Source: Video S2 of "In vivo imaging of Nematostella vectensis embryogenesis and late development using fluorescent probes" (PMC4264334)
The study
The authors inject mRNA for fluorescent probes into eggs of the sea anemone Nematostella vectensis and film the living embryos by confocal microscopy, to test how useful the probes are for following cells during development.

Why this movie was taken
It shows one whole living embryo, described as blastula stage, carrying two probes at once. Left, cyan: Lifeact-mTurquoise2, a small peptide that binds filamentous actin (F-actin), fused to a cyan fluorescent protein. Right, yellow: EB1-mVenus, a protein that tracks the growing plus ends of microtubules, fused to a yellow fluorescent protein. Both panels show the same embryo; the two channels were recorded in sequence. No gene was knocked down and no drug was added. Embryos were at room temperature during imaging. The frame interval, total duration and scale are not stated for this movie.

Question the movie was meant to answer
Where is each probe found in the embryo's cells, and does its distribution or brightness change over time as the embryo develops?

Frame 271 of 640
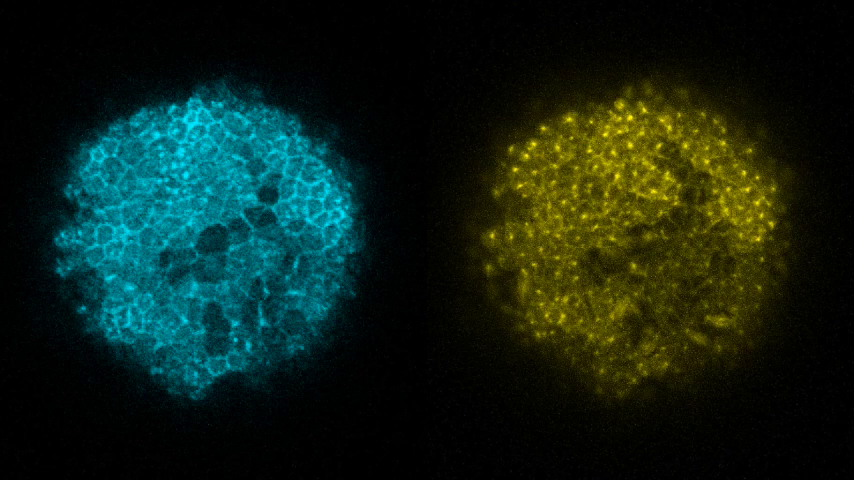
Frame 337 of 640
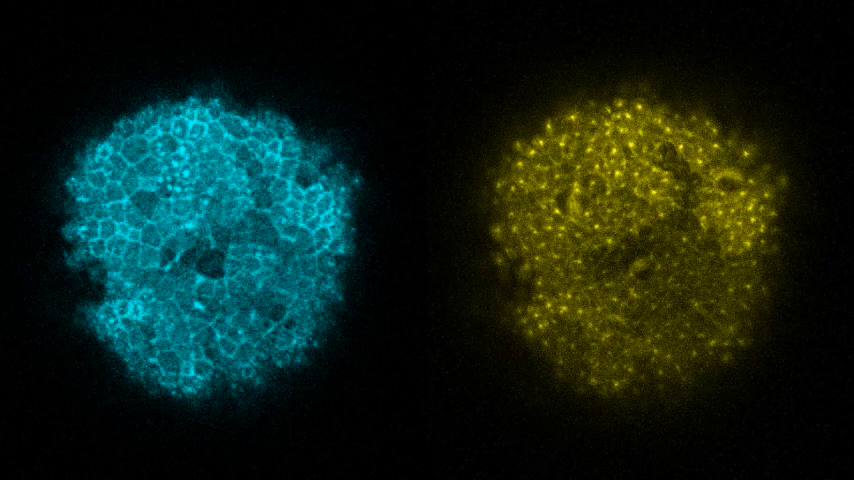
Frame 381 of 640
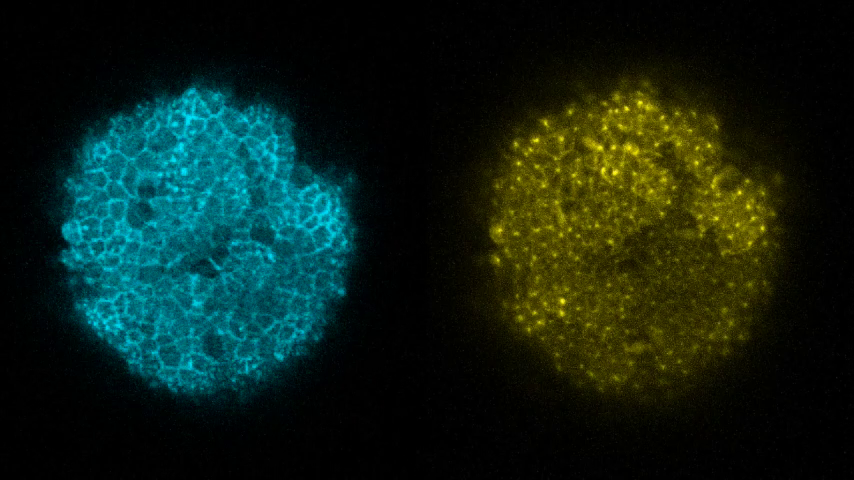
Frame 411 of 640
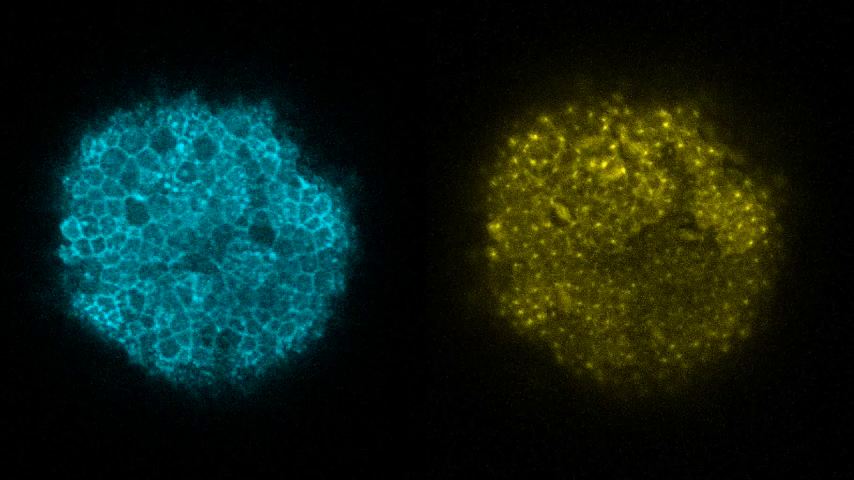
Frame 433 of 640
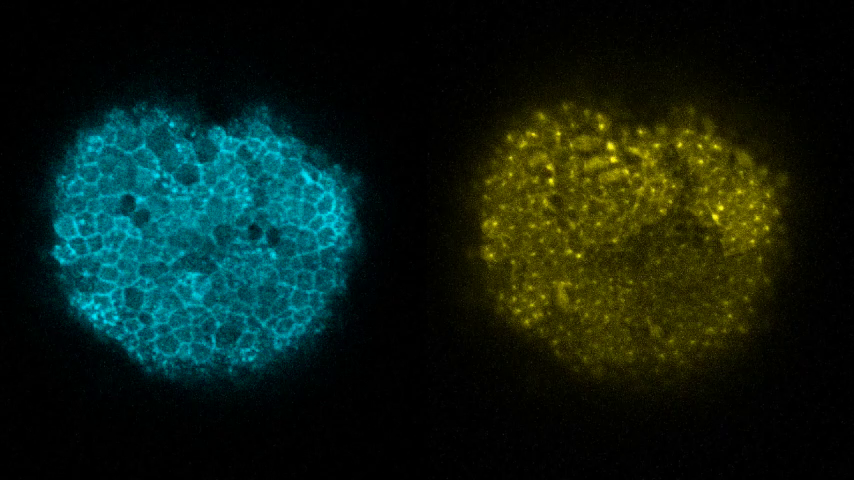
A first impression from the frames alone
Indentations appear in succession around the embryo and broadly follow where cells are in mitosis. Seen: the lower margin is notched around 263-310, the left and upper right around 325-388, the top at 433-471, the upper-left flank at 482-555, and the upper left and lower margin again at 639. Most of these notches close again. Mitosis is prominent in the lower half before about 310 and in the top from about 411. Notes 5-10 also place rounded cells beside the dents. Broad Lifeact dimming at the lower right around 200-263 may be a shallow version of the same thing. Established: mitotic rounding changes cortical tension and can promote epithelial bending in other tissues, and early Nematostella blastulae are known to oscillate. Inference: a moving mitotic domain may carry a moving soft or buckling zone, so oscillation could continue locally after synchrony is lost. Slow rocking of the embryo is the main alternative.

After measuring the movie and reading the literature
Embryo edge dents, not shown to follow division
In one live sea anemone embryo, real dents open at different places on the edge of the optical section and several close again, but only 10 of 18 had a dividing cell nearby beforehand, which is exactly what random positions would give.

The decisive test came out against the proposed link. I detected 18 local dents in the margin of this one embryo. In 10 of 18, a dividing cell lay within 15 degrees in the 20 images up to the dent's peak; rotated positions give 10.1. Counting back from dent onset it is 9 of 18 against 10.9. The spindle labels were made by hand at 12 time points and were not blind. With that sampling the test would probably have caught a link at 70% of dents, but not one at 30%. Tests that would settle cause, namely a volume reconstruction, a block to mitotic entry and further embryos, cannot be run on these files.

What is seen is real. Tracing the edge in 147 distinct images shows notches at the lower margin before about f265, the left (peak f339), the upper right (peak f395), then a large one that starts at the top near f429 and shifts to the upper left by f507, and a last one at the lower margin that is still open at f639. Their floors are darker than mitotic cells in both probes, in 5 of 5 sampled, and transmitted light shows clefts near the top dent. Opposite edges are uncorrelated and surface patches move about 7 px or less from f437 to f571, so simple rocking is a poor account of the largest dents, though one plane cannot exclude tilt of a bumpy surface.

Some evidence favours mitosis. At 4 of 5 sites that I picked, a spindle is visible before half depth, and the half with more spindles also has deeper notches (r 0.71). But random positions hit a spindle about 56% of the time; two of those four sites had begun to indent before the spindle that I noted; the late lower dent had none; and the half-embryo correlation falls to -0.05 in first differences, so it rests on one slow swing. Sector by sector it is also weak.

I conclude that the blastula surface changes shape locally and partly reversibly, from a cause that these data do not identify. A moving soft zone carried by mitosis is not shown.

The source paper uses the movie for cell division and bleaching. It shows rounding of dividing cells and, in an earlier embryo, closing clefts, but the parts read do not describe these dents. Asynchronous cleavage and weak junctions are in print. Blastula pulsation is, from memory, also published. Little is new beyond a description of one embryo.

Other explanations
1. Mitotic rounding loosens small patches and opens dents (the reader's idea), about 20%. For: 4 of 5 chosen sites. Upper right: spindle f309, half depth f351; left: spindle f241, half depth f275; top: spindles f407, half depth f417; upper left: spindles f451-477, half depth f489. Upper-minus-lower notch depth against spindle share r 0.71 (0.67 with a slightly different split). Against: 10 of 18 equals chance, and since random positions hit about 56%, 4 of 5 is not more than expected; the upper-right notch already passes 12 px at some angle at f279, and the left site passes 6 px at f215, both before the spindles noted there; angular r 0.067 (p 0.13), best lag 0.15 (17% of rotations), detrended 0.20 (11%); half-level r is matched by 1 of 11 time shifts, falls to 0.54 after detrending and to -0.05 in first differences, so it reflects one slow shared swing; it is also higher on another axis (0.90 at 60 deg, 0.11 at 0 deg) and nearly flat from lag -15 to +15, giving no order.
2. Rocking, drift or focus change carrying a bumpy surface through one plane, about 15%. For: patches move up 14-27 px in total; low-order modes carry much margin change. Against: opposite margins r 0.04; patches move only about 7 px or less from f437 to f571.
3. Probe dimming in mitotic cells, or damage by light, about 5%. Deep floors are well below mitotic-cell brightness, but dimming exaggerates the early left notch and explains the lower-right dimming at f200-263. EB1 falls from 103 to 57.5; damage is untested.

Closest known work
Nearest opened: PMC4264334 (the source). Same embryo, reports rounding of dividing cells and, in an earlier embryo, clefts closing by compaction. Left as new: only a description of where and when marginal dents open in this one embryo.
PMC4476184 (opened by keyword): Nematostella cleavages are non-synchronous with weak cell junctions; no dents in the passages read.
PMC3035026 (opened by keyword): no match for oscillation, pulsation or blastula terms.
PMC9187723 and PMC3332010: abstracts only; Drosophila propagating furrow by buckling, and zebrafish spindle position.
Recalled, not opened and not found: Fritzenwanker 2007 on early Nematostella development and blastula pulsation; Ragkousi 2017 on cell-cycle-coupled polarity and contact oscillations. If recalled correctly, shape change in this blastula is already known.

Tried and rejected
Mitosis-leads-dent, tested on all 18 notches: at chance. Half-embryo correlation: does not survive first differencing. My earlier 60% for local mitotic loosening rested on five hand-picked sites and was withdrawn. Two automatic spindle detectors mostly marked centrosomes and missed spindles; a check returned nothing; spindles were hand-marked at 12 time points, not blind to notch position, so brief mitoses between them are missed. Inset outline tracking failed at most angles (10 of 72 complete, r 0.24). Lower-right dimming as a shallow dent: rejected. Patch tracking recovered a synthetic 2.3,-1.5 px shift as 2.0,-1.3. Not runnable here: volumetric surface reconstruction, a block to mitotic entry, repeats in other embryos.

